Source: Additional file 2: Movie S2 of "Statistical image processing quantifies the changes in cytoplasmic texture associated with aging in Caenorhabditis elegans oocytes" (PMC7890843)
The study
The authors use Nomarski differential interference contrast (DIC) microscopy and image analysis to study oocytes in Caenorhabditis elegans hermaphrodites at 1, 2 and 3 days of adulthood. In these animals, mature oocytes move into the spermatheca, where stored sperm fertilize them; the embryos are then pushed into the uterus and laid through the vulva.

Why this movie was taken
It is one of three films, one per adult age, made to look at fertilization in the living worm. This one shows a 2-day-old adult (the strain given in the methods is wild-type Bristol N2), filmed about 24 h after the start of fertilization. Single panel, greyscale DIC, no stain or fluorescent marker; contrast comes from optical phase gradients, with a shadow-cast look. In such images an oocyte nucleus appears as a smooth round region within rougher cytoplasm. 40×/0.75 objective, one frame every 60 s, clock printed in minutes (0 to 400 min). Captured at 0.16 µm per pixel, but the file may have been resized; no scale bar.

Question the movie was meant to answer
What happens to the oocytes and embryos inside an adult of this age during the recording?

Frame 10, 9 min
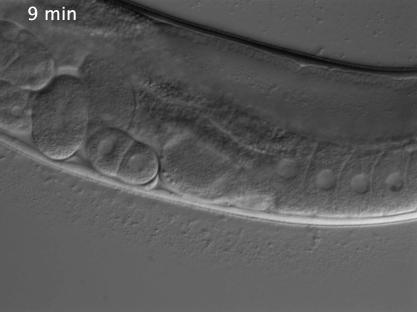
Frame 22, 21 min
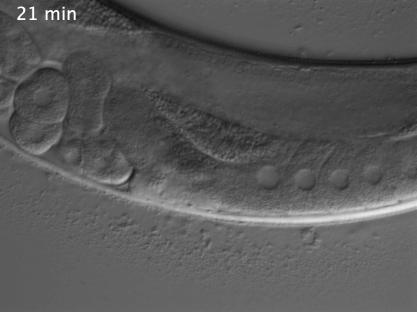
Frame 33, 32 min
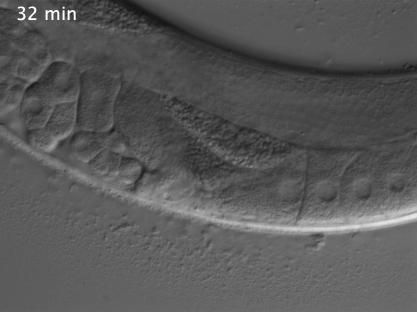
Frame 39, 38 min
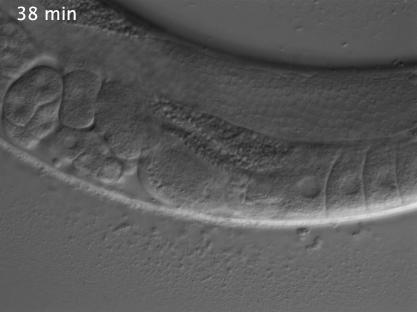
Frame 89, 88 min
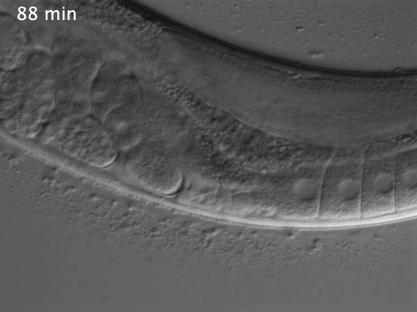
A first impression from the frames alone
The one-cell stage looks stretched to about 70 min while later cleavage cycles stay fast. The best-supported zygotes entered the spermatheca near 8 and 318 min and first split near 77-78 and 385-386 min. Three less secure matches give a similar 68-72 min. Yet embryos in the same uterus went from two to about four cells in roughly 12-15 min. From established knowledge, first cleavage usually follows fertilization by roughly 40-50 min at ordinary room temperature, and the next divisions come about 10-15 min later. A cool slide should stretch both stages in proportion, so the mismatch suggests a delay specific to meiotic completion, pronuclear formation or pronuclear migration. Squeezing in a crowded uterus or low oxygen under the coverslip are possible causes. The earlier summary noted that the delay is constant, but not that it seems long for these cleavage cycles. Wrong zygote matching or a cleavage hidden by focus could create the effect.

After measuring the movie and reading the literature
Slow first division, but second slows too
In one filmed worm, five of five fertilized eggs took about 68 minutes to divide first, but the second division was also slower in all five late embryos where it could be scored, so the fast comparison embryos, which divided in the first half hour, were the wrong reference.

The key test inside this worm cannot be run: the fast embryos were fertilized before filming, so their one-cell stage is unknown. The tool measure of the late two-cell stage came out clean in only one of three embryos. What follows rests mainly on hand-scored times in one worm per age.

A worm zygote finishes meiosis, unites its pronuclei and divides; the daughters soon divide again. The first reader saw about 70 min for the first step and 12-15 min for the next, and proposed a delay specific to the one-cell embryo.

The long first step is real: five of five zygotes took 66-70.5 min (mean 68.2), and zygote D was followed throughout.

The contrast does not hold. The quick two-cell stages, about 12 min, are in two embryos that finished by 27 min. Five of five later embryos are longer: about 24, 20, 15.5, 24 and 20 min, a mean of 20.9, 1.7-fold. A contrast measure of the daughter nucleus agrees clearly for D (collapse at 21.5 min, against 10 in A and 13-14 in B), is ambiguous for F, and fails for C. J still holds a nucleus 14.5 min after cleaving.

In the day-1 film, five zygotes take about 48 min and then about 16.6 min, ratio 2.9; late in this film the ratio is 3.3. Pairing late zygotes with early two-cell embryos gives 5.6, the reported mismatch.

Some measurements go the other way. E's ratio is 4.4. Relative to day 1, the one-cell stage is 1.41 times longer but the two-cell stage only 1.26 times. Apparent pronuclear meeting to cleavage is about 27 min in F, against 11 in A and 8 in a day-1 zygote. Three of five zygotes show a transient furrow-like line about 36 min after entry, then need 30 min more. A modest extra delay around pronuclear migration is therefore not excluded.

The slowing is seen; its cause is untested. Temperature, oxygen, hunger, pressure and age remain open. The day-1 worm, mounted the same way, did not slow with time, which weakens the mount as a simple cause. Temperature is known to set the pace of the first cycle, with a Q10 near 2.8.

In the passages read, the paper gives no cleavage times. Its figure images could not be seen; Fig. 1 returned only a caption.

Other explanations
(1) A partly stage-selective delay after meiosis, around pronuclear migration: about 15%, on top of the general slowing. For: F's apparent 27 min from pronuclear meeting; 3 of 5 zygotes (D, H, J) show a transient furrow-like line about 35-37 min after entry and then take about 30 min to cleave; one-cell 1.41x v two-cell 1.26x relative to S1; E's ratio of 4.4. Against: F's nuclei and the lines are ambiguous in one focal plane; D, F and H have ratios of 3.4, 2.9 and 3.3, near S1's 2.8-3.2. 
(2) First cytokinesis tried at about 36-45 min, regressing, with the scored split a second attempt: about 5%. For: the transient lines; F's nucleus seen at 115-119, lost, seen again at 130-139. Against: D splits cleanly into two with one visible nucleus per cell; pseudocleavage, folding and focus are simpler. 
(3) Wrong zygote matching: under 5% for D; higher for E, F and H, though all five fall at 66-70.5 min in order of fertilization. 
(4) Late two-cell stages overestimated because a division out of the focal plane was missed: about 7%. For: F's dips. Against: D's clean curve and J's visible nucleus at 14.5 min. 
(5) Day-2 age effect on S2 v S1: untestable with one worm each, and does not explain fast A and B.

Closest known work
Nearest opened: PMC4415524, temperature-controlled DIC of the C. elegans first cell cycle; duration follows Arrhenius kinetics within the thermal range and the fraction of time in mitosis is temperature-independent. Same: general slowing of the early cycle by conditions is known. Differs: timed from pronuclear meeting to cytokinesis, with no comparison with the two-cell stage in the passages read, and not a mounted-worm time course. PMC12394406 (opened): early cycles in six ectotherms, Q10 about 2.8; a 1.7-fold slowing would equal about 5 C, a calculation, not a measurement here. PMC3536676 (opened): the nanoparticle mount; passages returned give no cleavage timings. PMC11706408 (opened): reduced insulin signalling or caloric restriction delays germline stem cell mitosis; different cells. Abstract only: PMC4670008 (oxygen gives non-uniform scaling in Drosophila), PMC1343549 (anoxia arrests worm embryo cycles). Left as new: only that embryos in one mounted worm went from about 12 to about 21 min two-cell stages, a technical observation.

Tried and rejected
Roughness as a nucleus marker was too noisy; blob contrast was clean for A, B and D, ambiguous for F, unusable for C. Embryo I (entry about 261) was dropped because its first cleavage could be 323 or 333 min; G because its first cleavage lay in a contraction. Dropping them is a selection: only 5 zygotes support the mean. Reading the 44-48 min line in D as its true first cleavage was rejected because it is gone by 51-52 min and one cell remains until 77. One-minute sheets for Movie S1 and rechecks of S2 entries could not be displayed, so S1 times come from 2-3 min sheets. The missing in-worm test (one-cell stage of A and B) cannot be run.

